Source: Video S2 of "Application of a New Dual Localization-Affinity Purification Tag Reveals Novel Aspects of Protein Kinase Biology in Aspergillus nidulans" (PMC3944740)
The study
The authors tag protein kinases of the filamentous fungus Aspergillus nidulans at their own genes, to see where they locate in living cells and what they bind. One of them is An-Cdc7, an essential kinase of the family needed for DNA replication.

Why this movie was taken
It follows a living cell with the An-cdc7 gene deleted (ΔAn-cdc7). Uninucleate spores from a heterokaryon (a strain carrying both wild-type and deleted nuclei) were germinated at 32° in selective medium in which only deleted cells form germ tubes. Three panels are stacked: top, histone H1-mCherry (label H1, grey), marking chromatin; middle, GFP-tubulin (label Tub, grey), marking microtubules; bottom, the merge, H1 red and tubulin green. Spinning-disk confocal, shown as maximum projections. The printed clock is in minutes, from -45 to 135; 121 frames, so about 1.5 min apart. No scale bar is visible in the frames supplied.

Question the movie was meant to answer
How do the chromatin and the microtubules of a cell lacking An-Cdc7 behave over time?

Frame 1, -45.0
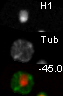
This cell is a germinating *A. nidulans* spore whose single haploid nucleus lacks the An-cdc7 gene. In yeast and animal cells, Cdc7 with its partner Dbf4 phosphorylates the MCM helicase so that replication origins can fire. A normal germling swells, replicates its DNA, divides its nuclei without immediately dividing the cell, and extends a germ tube. In interphase its microtubules lie in the cytoplasm. At mitosis in this fungus the nuclear pores partly disassemble, tubulin enters the nucleus, and a spindle forms between the spindle pole bodies. The deletion therefore asks whether a nucleus that probably cannot replicate properly stays in interphase or tries to divide anyway. Some Cdc7 protein inherited from the heterokaryon could blur the answer early on.

For now the cell looks to be in interphase. H1 fills one ovoid nucleus, not condensed into a compact mass. It is denser at one end, and the paler end may include the nucleolus, which holds little chromatin. GFP-tubulin is spread through the cytoplasm, with a few brighter patches near the cortex that are probably microtubules or bundles, and no spindle bar crosses the chromatin. The cell is still round, with no germ tube. One frame cannot tell whether its DNA has replicated.

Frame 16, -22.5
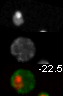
The cell remains in interphase while its nucleus moves and changes shape. H1 keeps one dense domain attached to a broader, paler one, and the nucleus turns so that the dense end swings round, then shifts towards one side of the cell. GFP-tubulin is weaker over much of the nucleus around -33 to -30, as expected if tubulin is still excluded from it, and no spindle appears.

The cytoplasmic microtubules keep remodelling: bright cortical bundles form at -27 and have faded by -22.5. The pale lobe reaches towards those bundles just before the nucleus settles on that side, so microtubule motors such as dynein are probably pulling on it, though rotation within the projection could contribute. The contrast between the dense and pale domains fluctuates from frame to frame as the nucleus turns, without a steady rise, so there is no sign of mitotic condensation beginning. The pale domain clearly contains H1, so the notch seen beside the dense domain around -27 is a better candidate for the nucleolus than the pale end I suggested earlier. There is still no germ tube.

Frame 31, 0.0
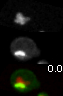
The cell has now entered mitosis even though it lacks An-Cdc7. At -1.5 microtubules still run through the cytoplasm and along the cortex; by 0.0 they are gone, and tubulin is concentrated in one short, thick, intensely bright bar: a spindle. So the microtubule switch took no more than about 1.5 minutes, consistent with abrupt activation of mitotic kinases such as Cdk1 and NIMA. If DNA replication has failed, as is likely, no checkpoint has stopped this entry; budding yeast depleted of Dbf4, Cdc7's partner, likewise goes on to a reductional anaphase [PMC1976610].

The chromatin begins to change first. The dense H1 domain evens out by -1.5, before any spindle is visible, and by 0.0 H1 is an irregular, lobed mass, with the spindle along one edge and arms extending away from it, whereas chromatin normally gathers compactly on the spindle. Unreplicated chromosomes have no sister kinetochores to attach to opposite poles, which could explain this.

Before mitosis, the nucleus kept turning and shifting. A germ tube began to emerge around -18, where microtubules converge on the cortex, so polarized growth started in interphase.

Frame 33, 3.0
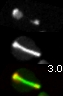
The spindle of the An-Cdc7-null cell elongates almost as soon as it has formed and splits the chromatin very unequally. By 1.5 it had roughly doubled in length, and most H1 lay near one pole, with a beaded strand running along the spindle to the other. By 3.0 the strand has parted, leaving a large mass at one pole and a small one, with a short tail and less than half as much H1, at the other. No balanced pair of sister masses appeared.

This looks like anaphase, but movement alone does not show that the cell has triggered anaphase. Eight unreplicated chromosomes, each with one kinetochore, would be pulled to whichever pole captured them, and without sister cohesion to resist, the spindle could elongate too early, even while the mitotic state persists. Alternatively, partly replicated DNA could have formed a stretched bridge.

The spindle machinery itself works. Elongation slowed after 1.5 as the spindle came to span the cell, bowing slightly, with one end near the germ tube. The cytoplasm dimmed, consistent with free tubulin being drawn into the spindle.

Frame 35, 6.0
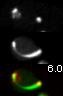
The An-Cdc7-null spindle keeps elongating although the cell leaves it no room, so it buckles. Between 3.0 and 4.5 the nearly straight bar bends sharply, and by 6.0 it curves along the cortex. Its poles are no farther apart, but the path along it is roughly a quarter longer, so elongation did not stop when it spanned the cell. Sliding and growth of overlapping midzone microtubules probably drive this, as in other anaphase B spindles. The bundle becomes uneven: thick from its middle to the pole near the germ tube, but thin toward the other pole, where microtubules have probably depolymerized.

H1 near the germ tube draws in its tail and rounds into a compact spot. At the opposite pole, a similar-sized dense domain stays beside the spindle end while paler chromatin breaks into loose lobes, perhaps poorly attached chromosomes. Much of the imbalance therefore lies in this pale material. Cytoplasmic microtubules have not returned, suggesting mitotic exit is incomplete.

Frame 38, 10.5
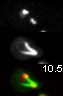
The An-Cdc7-null cell cannot keep its chromatin apart: the spindle stops elongating, comes apart unevenly, and the two chromatin groups swing back towards each other. From 6.0 to 9.0 the poles stay far apart while the tubulin linking them thins and the thick bundle shortens towards the germ tube. By 9.0 the far end splays into two strands, and H1 near the germ tube has separated into two spots on the short bundle. Its chromosomes are therefore still being moved about.

Between 9.0 and 10.5 the gap between the H1 groups roughly halves, and tubulin forms a bright V. One arm joins the far chromatin to the germ-tube group; the other ends without H1. The weakened midzone probably stopped resisting compression, letting the bent spindle fold or its half-bundles break free, with motors or new microtubules pulling the groups together. Because bright bundles persist and no cytoplasmic array has clearly returned, normal mitotic exit still seems not to have happened.

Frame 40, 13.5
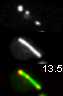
The An-Cdc7-null cell rebuilds a bipolar spindle and drives its chromatin apart again, so the collapse I described by 10.5 was not the end of spindle activity. The V arm without H1 fades in place by 12.0 and is gone by 13.5, so it probably depolymerized, freeing tubulin. Meanwhile the arm joining the H1 groups straightens and lengthens, fastest after 12.0, into one thick bar spanning the cell. The gap between the outer H1 masses nearly doubles, although tilting within the projection could add a little. Renewed midzone overlap, with sliding and growth, probably powers this second anaphase B-like elongation.

The far H1 group splits: a dense spot travels with its pole, while a smaller one stays on the bar, with paler chromatin moving in beside it. Chromosomes without sister kinetochores, or weakly attached ones, could lag like this. With cytoplasmic microtubules still absent, the cell probably remains in a mitotic state, allowing repeated attempts at segregation.

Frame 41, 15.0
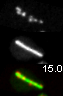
The An-Cdc7-null cell holds one robust spindle, but its chromatin disperses along it instead of staying gathered near the poles. The dense H1 masses of 13.5 are replaced by about six or seven smaller, dimmer spots strung from pole to pole, including several in the middle that probably incorporate the paler chromatin. Haploid *A. nidulans* has eight chromosomes, so many of these may be single, unreplicated chromosomes, though overlapping chromosomes or broken fragments cannot be excluded.

A chromosome with one kinetochore cannot be held under tension between poles. In other cells, Aurora B releases such attachments, so these chromosomes could be detaching, recapturing microtubules and moving repeatedly. The spindle is only about a tenth longer and has swung slightly, so elongation has slowed and stretching alone cannot explain the scatter. This weakens my reading of the re-separation by 13.5 as a second anaphase B-like division: the chromatin was not stably parted. The cytoplasmic array is still absent, consistent with continued mitosis.

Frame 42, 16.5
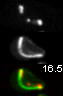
The An-Cdc7-null cell now seems to begin leaving mitosis: its chromatin gathers at the two poles while the spindle elongates sharply. By 16.5 the path along the spindle is about a third longer, but the poles are no farther apart, so the bundle bends along the cortex. Its middle dims as tubulin stays brightest near the poles, consistent with midzone sliding thinning the overlap, as in anaphase B. The scattered H1 spots have become two compact masses at the poles, suggesting kinetochore microtubules shortened, as in anaphase A. One spot lags off the bundle, with a faint H1 trail towards the germ-tube mass.

Faint microtubules reappear in the cytoplasm and along the cortex, the first sign that an array outside the spindle may be returning, although most tubulin is still in the spindle. Mitosis has already lasted more than twice the roughly 7 minutes measured in wild-type hyphae [PMC4086812]. Probably the spindle checkpoint, sensing kinetochores without tension, delayed exit and has now been satisfied or overridden; nothing here reports the checkpoint itself.

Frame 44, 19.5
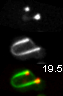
The An-Cdc7-null spindle keeps elongating without parting the genome further. Its length changes little until 18.0, then the path along it grows by roughly 40% by 19.5, folding it into a hairpin along the cortex. The chromatin groups therefore end only about half as far apart as at 16.5, though tilting could contribute. Two bright half-bundles flank a thin, dim bend, so few microtubules probably remain there; sliding and growth of overlapping microtubules still seem to provide the push.

H1 is now a compact mass at each pole, larger near the germ tube, so the division remains unequal. The lagging spot shifts towards the far pole and dims by 18.0, and by 19.5 only a faint H1 cloud remains. That chromosome may have joined a pole mass or decondensed; the cloud may be unbound H1 or nucleolar material.

Cytoplasmic microtubules remain sparse, with one faint cortical bundle near the far pole. Mitotic exit is still likely but unfinished, and this buckled state resembles that before the earlier collapse.

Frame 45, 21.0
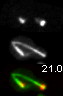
The An-Cdc7-null spindle stops elongating and instead swings round, carrying its chromatin groups farther apart. The path along it is about the same as at 19.5, so the gap between the H1 masses, roughly 60% wider, comes from the bundle rearranging. The rounded bend becomes a sharp kink against the cortex, the far pole crosses to the opposite side of the cell body, and the larger mass moves deeper into the germ tube. The tubulin joining the two half-bundles remains continuous but dim, so a weak midzone probably acts as a hinge. Stored bending force or motors pulling on astral microtubules could drive the swing; rotation in depth could contribute.

The far H1 mass stretches along its half-bundle, suggesting its chromosomes are not tightly clustered. Faint H1 now lies beside the germ-tube mass, making that a likelier destination for the dispersed material than the far pole. A faint tubulin streak leaves the far pole, but the cortical bundle seen at 19.5 is gone, so the interphase array is still not established.

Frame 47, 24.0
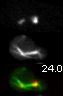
The An-Cdc7-null cell reorganizes its spindle abruptly and sends more microtubules into the cytoplasm, but it has not dismantled the spindle. Until 22.5 the hairpin remained continuous and lengthened a little, its midzone fading near the far pole. The kink I called a hinge at 21.0 rounded out, so it was probably a temporary bend pressed against the cortex.

By 24.0 the long arc is gone. The far half-bundle persists, while another thick bundle joins the two H1 groups: either the germ-tube half-bundle pivoted, or new microtubules grew between the poles. A few finer microtubules fan out from the bundle ends, along the cortex and into the germ tube. The rest of the cytoplasm does not brighten, and about nine tenths of the tubulin held in bright bundles at 22.5 is still there, so little has been released. The groups end about a third closer than at 21.0, mainly because the germ-tube mass moves back towards the cell body.

This resembles the V at 10.5, but that collapse lacked the extra microtubules, so mitotic exit may be starting. The far H1 mass dims and spreads, perhaps decondensing, while the larger germ-tube mass remains compact, so the unequal division persists.

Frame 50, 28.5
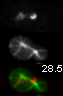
The An-Cdc7-null cell re-extends its long spindle before showing clearer signs of mitotic exit. By 25.5 most of the fine microtubules have gone and tubulin is in two thick half-bundles. By 27.0 one continuous bundle runs along the cortex to the germ tube, with H1 at both ends, about twice as far apart as at 24.0. Midzone sliding and growth probably rebuilt it. Such a reversal has a precedent: *A. nidulans* nuclei lacking the envelope protein Src1 leave mitosis and then slip back into a mitotic-like state [PMC4492595]. Whether the same happens here is a guess.

By 28.5 the link between the poles has more than halved, and microtubules radiate from both ends to the cortex, probably nucleated by spindle pole bodies as mitotic kinase activity falls. The cytoplasm now brightens as bundles lose tubulin.

Chromatin-associated H1 falls by over a quarter from 22.5 to 27.0, then starts to recover, while the faint H1 signal in the cytoplasm stays raised. Some H1 has probably come off the chromatin, though defocus could contribute. Brightness is therefore a poor identity mark: the brighter group is on the cell-body side at 25.5 and 27.0 but the germ-tube side at 24.0 and 28.5, so the groups may have exchanged places or changed their H1 load.

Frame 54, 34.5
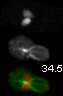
The An-Cdc7-null cell now completes its exit from mitosis, leaving two unequal chromatin masses that move independently. By 30.0 the tubulin link between the poles is gone. Two separate bundles remain, and by 31.5 each lies against one H1 mass; by 33.0 they have thinned into a fine cytoplasmic array. The brighter mass rounds up and broadens, consistent with decondensation inside a re-formed nucleus. If the DNA never replicated, each nucleus probably holds only part of the genome, which should eventually be lethal.

At 33.0 a small, faint H1 body lies between the two, possibly a micronucleus from a lost chromosome or a remnant of the nucleolar compartment; it is no longer distinct at 34.5.

The brighter nucleus moves deep into the cell body while the dimmer one moves to the neck; by 34.5 they sit side by side. Such rapid movement makes the exchange of places I suggested at 28.5 more plausible. Microtubules now sweep along the germ-tube cortex and converge on a bright focus between the nuclei, probably organized by their spindle pole bodies.

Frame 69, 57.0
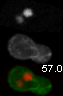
The An-Cdc7-null cell has settled into interphase as a binucleate germling, confirming that mitosis ended around 30. The bright tubulin focus between the nuclei is gone by 39.0. A changing array of fine cytoplasmic and cortical microtubules then persists, with no spindle. The germ tube extends slightly, and by 57.0 a bright bundle reaches its tip, so polarized growth survives the abnormal division.

The two nuclei stay separate and unequal. The H1-rich nucleus becomes rounder, while the other stays dimmer and ends somewhat smaller, consistent with unequal DNA content, perhaps with poorer histone import. The small H1 body seen at 33.0 does not reappear.

Both nuclei circulate through the cell body, changing places between 49.5 and 54.0 and again by 57.0, which supports the exchange suggested at 28.5. At 42.0 the brighter nucleus sits beside a cortical tubulin focus, so microtubule motors such as dynein may be pulling it there. Whether either nucleus attempts replication cannot be seen.

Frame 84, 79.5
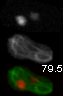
The An-Cdc7-null cell stays in interphase, about 50 minutes after leaving mitosis, with no spindle and no whole-nucleus condensation. Its fine microtubule array becomes more bundled: a bright bundle appears on the cell-body cortex at 64.5, long bundles run from the body into the germ tube by 72.0, and at 79.5 they loop around inside the tube, which has barely lengthened.

Both nuclei remain mobile and trade places at least three times. The dimmer one tapers towards the neck at 60.0 and the brighter one draws to a point towards the tube at 72.0, which suggests pulling by microtubule motors, probably through the spindle pole bodies.

The H1-rich nucleus now often shows a dense spot within paler chromatin, resembling the dense domain before mitosis, so it has probably regained some interphase organization. The other nucleus shows no such spot and becomes dimmer and more diffuse, as expected if it lacks much of the genome or imports H1 poorly; lying deeper could also dim it.

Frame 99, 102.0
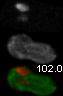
The An-Cdc7-null cell stays in interphase, now roughly 70 minutes after leaving mitosis, and keeps growing slowly at its tip while neither nucleus condenses or builds a spindle. The whole germling lengthens by roughly a tenth, mostly in the germ tube. Microtubules repeatedly reach the tube's tip, with tubulin converging there at 84.0, 87.0 and 102.0, so they probably help sustain polarized growth by delivering cargo. The loop in the tube is gone by 84.0, when a long bundle runs through the neck; a similar loop returns at 94.5 and opens into a finer array by 102.0.

The nuclei exchange sides of the cell body between 87.0 and 90.0, and by 102.0 the H1-rich one lies near the cortex, elongated, with its dense domain often at one end. The other nucleus has faded further and become patchy. Bleaching alone should affect both nuclei alike, so it is probably losing chromatin or H1, or failing to import H1, although greater depth could contribute. Neither nucleus gives visible evidence of whether it has replicated.

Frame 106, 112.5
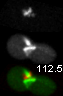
The An-Cdc7-null germling enters a second mitosis, about 75 minutes after leaving the first, and both unequal nuclei build spindles. At 103.5 a long interphase bundle still ran from the cell body into the germ tube. By 105.0 most cytoplasmic microtubules are gone and a short tubulin focus marks the H1-rich nucleus. By 108.0 the dimmer nucleus, now near the neck, has its own thick spindle. Shared cytoplasmic mitotic kinase activity probably drives this near-synchrony, and no checkpoint visibly blocks either nucleus.

H1 condenses into bright spots in the richer nucleus by 108.0, then into an irregular bar across its spindle. The other spindle is just as robust but carries only a few faint H1 spots. This nucleus therefore kept some chromatin and probably a functional spindle pole body, and spindle size does not follow H1 content.

Unlike the first spindle, which doubled in length within 1.5 minutes, the neck spindle barely lengthens from 108.0 to 112.5, and the other appears to lengthen modestly, perhaps partly through tilting. Cohesion between replicated chromosomes could explain this restraint, but the images do not show replication.

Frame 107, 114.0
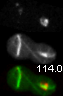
The two An-Cdc7-null spindles now behave differently, and their nuclei have apparently changed places. Faint H1 identifies the long cell-body spindle as probably the one previously at the neck. It has lengthened about 1.7-fold, ending the restraint I noted at 112.5, and is thinner, as expected when midzone microtubules slide apart in anaphase B. Its few H1 spots lie at one pole and beside the nearby shaft, with none visible at the other, so this division looks grossly unequal.

The H1-rich nucleus has travelled about 40% of the germling's length into the germ tube. Its bar has become a compact, uneven cluster around a short, thick bundle, with no separation into two masses. Fibres now extend from this bundle to the tube tip, so dynein pulling on astral microtubules could have hauled it there. Redistribution of chromatin between the adjacent spindles cannot be excluded at this interval.

A thin microtubule bundle crosses the neck, and fine fibres return elsewhere, perhaps signalling early mitotic exit, although the first mitosis showed that such arrays can be transient.

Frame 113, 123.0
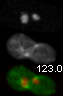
The An-Cdc7-null cell leaves its second mitosis still with only two visible nuclei, so neither spindle produced two lasting H1-labelled daughters. By 115.5 both thick spindles have broken down, leaving one short curved bundle and many cytoplasmic microtubules; the fibres returning at 114.0 did signal exit. This mitosis lasted only about 10 minutes, close to the roughly 7 minutes of wild-type hyphae [PMC4086812], against roughly 30 for the first, perhaps because the spindle checkpoint held it less long. The long spindle's apparent anaphase therefore left no second H1 mass, though an empty daughter compartment would be invisible.

Each H1 group is two-lobed at 117.0, then rounds up by 121.5, consistent with decondensation in re-formed nuclei. Total nuclear H1 drops by a quarter from 114.0 to 115.5 and then recovers, as it did at the first exit. The poor group regains far more than the rich one: its share rises from about a sixth at 114.0 to nearly a half at 120.0 and about 40% at 121.5. By 123.0 the nuclei are similarly bright, but one is larger and holds about 1.7 times as much H1. Release and re-import of H1 could explain this, but chromatin transfer between the neighbouring spindles is also possible, so H1 no longer identifies them reliably.

Both nuclei converge at the neck beside tubulin foci, probably pulled by microtubule motors.

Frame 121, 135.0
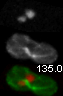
The An-Cdc7-null cell ends the movie back in interphase, with two separate nuclei and an active microtubule array, so the second mitosis did end by about 115.5. The thick tubulin bundle that now runs from between the nuclei through the neck into the germ tube is probably a cytoplasmic bundle rather than a third spindle: finer cortical microtubules persist, and H1 stays in two rounded, uncondensed masses beside it.

The nuclei are quickly pulled apart and brought together again. The smaller one reaches the far cortex of the cell body by 124.5, probably passing the larger one, then lies against it at 127.5, 130.5 and 135.0. Tubulin foci often lie beside them, again suggesting motors acting on microtubules.

The inequality seen at 123.0 persists: whenever the two are separate, the larger nucleus holds about 1.6 to 2 times as much H1 as the smaller, and from 130.5 it is also visibly brighter. The smaller one therefore keeps roughly a third of the H1, rather than falling back at once to its share before this mitosis. Without An-Cdc7, this cell cycles through two mitoses yet never produces balanced nuclei, consistent with dividing unreplicated DNA, though replication was never measured here.

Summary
Microtubules normally move nuclei in interphase and segregate replicated chromosomes in mitosis. Here both systems work without An-Cdc7, but the chromatin is not partitioned evenly. Until -1.5 the single nucleus turns and shifts among cytoplasmic microtubules, and a germ tube emerges around -18. By 0.0 a spindle has formed. By 3.0 it has elongated and separated the H1 unequally. The spindle then buckles, folds by 10.5 and re-extends by 13.5. H1 scatters along it at 15.0 and gathers at the poles by 16.5; the hairpin at 21.0 is followed by an abrupt reorganization at 24.0 and another re-extension by 27.0. The spindle link is gone by 30.0, leaving two unequal, mobile nuclei. Through a long interphase the germ tube grows slowly and the poorer nucleus loses over half its H1. Around 105–108 both nuclei build spindles again, but by 115.5 these are gone, and two uncondensed, still unequal H1 masses remain at 135.0. A likely explanation is unreplicated chromosomes: without sister kinetochores, they cannot hold stable attachments to both poles. Yeast depleted of Cdc7's partner Dbf4 also undergoes a reductional anaphase [PMC1976610].

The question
For this cell, the movie clearly answers how chromatin and microtubules behave. The deleted cell enters mitosis (0.0), builds a spindle that repeatedly elongates, bends and reorganizes (3.0–27.0), and moves H1 unevenly and partly reversibly (3.0, 10.5, 15.0). It exits with two unequal nuclei (30.0–34.5) and enters a second mitosis without lasting gain in nuclear number (105.0–115.5, 135.0). Loss of An-Cdc7 therefore prevents neither mitotic entry nor eventual exit. The movie only partly answers why: neither DNA replication nor checkpoint activity is measured, inherited Cdc7 protein may persist, and one cell without a wild-type control cannot show how typical this is. Because the study's Video S1 places An-Cdc7 on mitotic spindle pole bodies, a direct spindle role could also contribute.

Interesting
1. The first mitosis lasts about 30 minutes, with extra microtubules appearing and vanishing (24.0–25.5), but the second lasts about 10, close to the 7 of wild-type hyphae [PMC4086812]. A spindle checkpoint may hold the first and later weaken; in *A. nidulans* a checkpoint arrest without microtubules ends after about 45 minutes [PMC4492595]. The durations are clear; the cause is uncertain. Deleting *mad2* alongside An-cdc7 and imaging cyclin B would test it.

2. At 108.0–112.5 the H1-poor nucleus builds a spindle as robust as its neighbour's, so spindle assembly may depend more on spindle pole bodies than on chromatin amount. I am fairly confident of the observation, less of the explanation. Labelled spindle pole bodies and kinetochores, with DNA content measured per nucleus, would test it.

3. Nuclear H1 falls and recovers around both exits (22.5–33.0, 114.0–123.0). After the second, the smaller nucleus holds roughly a third of the H1, about twice the poor nucleus's share at 102.0. Histone may be released and re-imported, or chromatin may move between adjacent spindles; depth effects could contribute. I am fairly sure of the change, less of identity. Photoconvertible H1 plus a tagged chromosome locus would separate these possibilities.

